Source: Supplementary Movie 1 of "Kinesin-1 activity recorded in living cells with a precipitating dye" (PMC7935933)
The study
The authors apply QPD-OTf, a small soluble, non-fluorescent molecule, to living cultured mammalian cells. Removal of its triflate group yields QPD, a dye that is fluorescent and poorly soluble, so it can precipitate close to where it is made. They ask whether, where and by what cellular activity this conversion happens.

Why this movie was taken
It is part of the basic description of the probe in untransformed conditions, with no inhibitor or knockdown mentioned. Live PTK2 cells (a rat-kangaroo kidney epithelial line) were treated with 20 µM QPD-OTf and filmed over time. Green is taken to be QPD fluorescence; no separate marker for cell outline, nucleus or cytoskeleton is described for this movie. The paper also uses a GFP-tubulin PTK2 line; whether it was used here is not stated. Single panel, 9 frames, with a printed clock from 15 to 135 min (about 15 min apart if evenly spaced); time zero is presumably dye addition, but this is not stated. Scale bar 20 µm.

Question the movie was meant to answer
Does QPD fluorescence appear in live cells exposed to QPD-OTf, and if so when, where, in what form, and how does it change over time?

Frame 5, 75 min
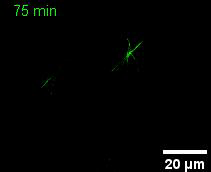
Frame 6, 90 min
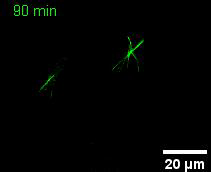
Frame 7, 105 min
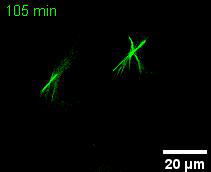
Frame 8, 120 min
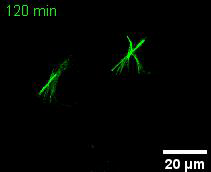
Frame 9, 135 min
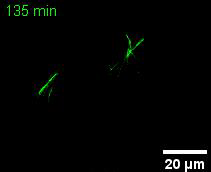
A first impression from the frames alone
A seemingly straight fibre drops out in its middle while both ends stay visible, twice in the same way. Seen: at 75 and 135 min the stretch between the hub and the far end is nearly invisible, while the hub and a faint far-end segment remain. At 90, 105 and 120 min the fibre is close to continuous. Inference: a rigid needle tilted through the focal plane should fade progressively toward one end, so loss of the middle alone does not fit a simple tilt. The fibre may arch in depth, as a track passing over or under an organelle or nucleus could. It may instead be a chain of separate deposits at different heights, or its middle may dissolve and refill. An arched or segmented fibre fits track-guided deposition better than a single crystal. The general focus-change explanation in the notes does not cover this detail.

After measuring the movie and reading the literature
Dye fibre's missing middle is probably focus
In one dye crystal in one cell, an arm seems to lose its middle in three of six frames; bright-field images show a line still there in the two of those three that can be checked, so part of the arm lying out of focus is more likely than the fibre breaking or refilling, but no depth data exist to prove it.

QPD crystals in these kidney cells are asters: a hub beside the nucleus with several arms. The claim concerns one arm of one crystal, whose middle seemed to vanish twice while its tip stayed visible. No depth data exist for it, so any cause is inferred.

The dip is in the pixels. The middle is fainter than the far end in three of six frames: 75 min (ratio 0.52), 90 min (0.83) and 135 min (0.34). It is brighter at 60 (2.53), 105 (1.23) and 120 min (1.16). So the first reader missed a shallow dip at 90 min, and the two strong dips are centred 1.5-2 um apart. All values are low, in a clipped, block-coded image. Compression of a continuous line rarely imitates the dip in simulation, though the true codec is unknown.

I tested the plainest account, that the whole image dims and the thinner middle falls below the display threshold. It failed. Subtracting constants from the bright frames never makes the middle fainter than the tip, and the 60 min frame is dim with no dip. Dimming is also uneven: the second crystal's main rod stays bright at 135 min.

What remains is that parts of the arm lie at different heights. The paper's Supplementary Fig. 2 shows the same field. In bright field a line runs from hub to lower left in both dip frames printed, 75 and 90 min, with a paler stretch in its middle. This speaks against dissolving at those times; a thinner middle is not excluded. By eye, tubulin looks like one focal plane at 75 and 90 min and another at 60 and 105 min: dip in two of two against none of two. That is four frames, unmeasured. Nothing comparable is printed for 135 min, the strongest dip.

The first reader's suggestion of a height change along the arm is therefore partly supported. Whether it is one arched fibre or several fibres of a sheaf cannot be told; bright field shows several rods side by side. The further step, that this favours deposition guided by a track, is untested. The paper already shows arms that bend, bundle and fan out in depth, so a rigid single needle was not the right alternative.

No repeat was counted in the two other movies: Movie 2 has a waist gap during wash-out, another place and condition, and Movie 3 was not measurable. The verdict is an ordinary optical-section effect, about 70% likely for this one arm. The nearest paper opened is the source itself, which prints the 75 min gap without comment.

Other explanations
1. Several fibres of the sheaf at different heights (a form of the best reading), about 40%: for, parallel rods in bright field, FIB-SEM arms fan out in depth in HeLa; against, the far segment lies nearly on the same line as the rest (offsets mostly within 1 px).
2. One fibre arched in depth (the other form, and the first reader's first option), about 30%: for, the ends remain while the middle drops, and bright field at 90 min shows a slight bend and pale middle; against, the minimum moves 1.5-2 um between 75 and 135 min, and no z-data.
3. Coding artefact alone, about 12%: for, blocky values at the far segment; against, simulated JPEG of a continuous faint line gave middle/far below 0.6 in 0-0.5% of trials at quality 50-75, 11% in the worst setting. Real codec unknown.
4. Dissolves and refills, about 5%: against, a line in bright field at 75 and 90 min (2 of 3 dip frames); not excluded at 135 min, the last frame, where no refill could be seen. The paler bright-field middle could also mean thinner material.
5. Chain of separate deposits, about 8%: for, patchy early deposit in HeLa at 20 min (Fig. 2d); against, no middle minimum at 60, 105 and 120 min (3 of 6).
6. Display floor alone, about 5%: refuted as sole cause by a check.

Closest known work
PMC7935933 (opened; the source) is the nearest: same field, prints the gap at 75 min, and shows by FIB-SEM (HeLa) that arms are bundles that bend and splay in depth. Left over: only the remark that this one PTK2 arm drops its middle in 3 of 6 frames and its likely optical cause. PMC11328177 (not opened, abstract start): lycobetaine nanofibres followed live in cells; similar object, nothing on gaps in the part seen. PMC11001417 (not opened): detection of crystals in living insect cells; loose relation. That optical sections lose out-of-plane parts of a fibre is established knowledge.

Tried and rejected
Display floor alone: rejected, constant subtraction from bright frames always leaves the middle above the far end (16 settings counting zero, ratio 1.16-2.90). It had seemed to fit the hub and upper-arm loss at 75 min (hub 0.40-0.53, upper 0.31-0.43), but not the order. Multiplicative dimming plus JPEG: does not make the dip. JPEG on synthetic lines: rarely makes it. Drift: frames 5, 6, 7 and 9 shift at most 2 px from frame 8, frame 4 up to 3 px; profiles were re-anchored. Movie 3 profile: too noisy. Crop of the 60 min bright field missed the crystal; only a check shows it. Literature searches found no mid-fibre gaps.

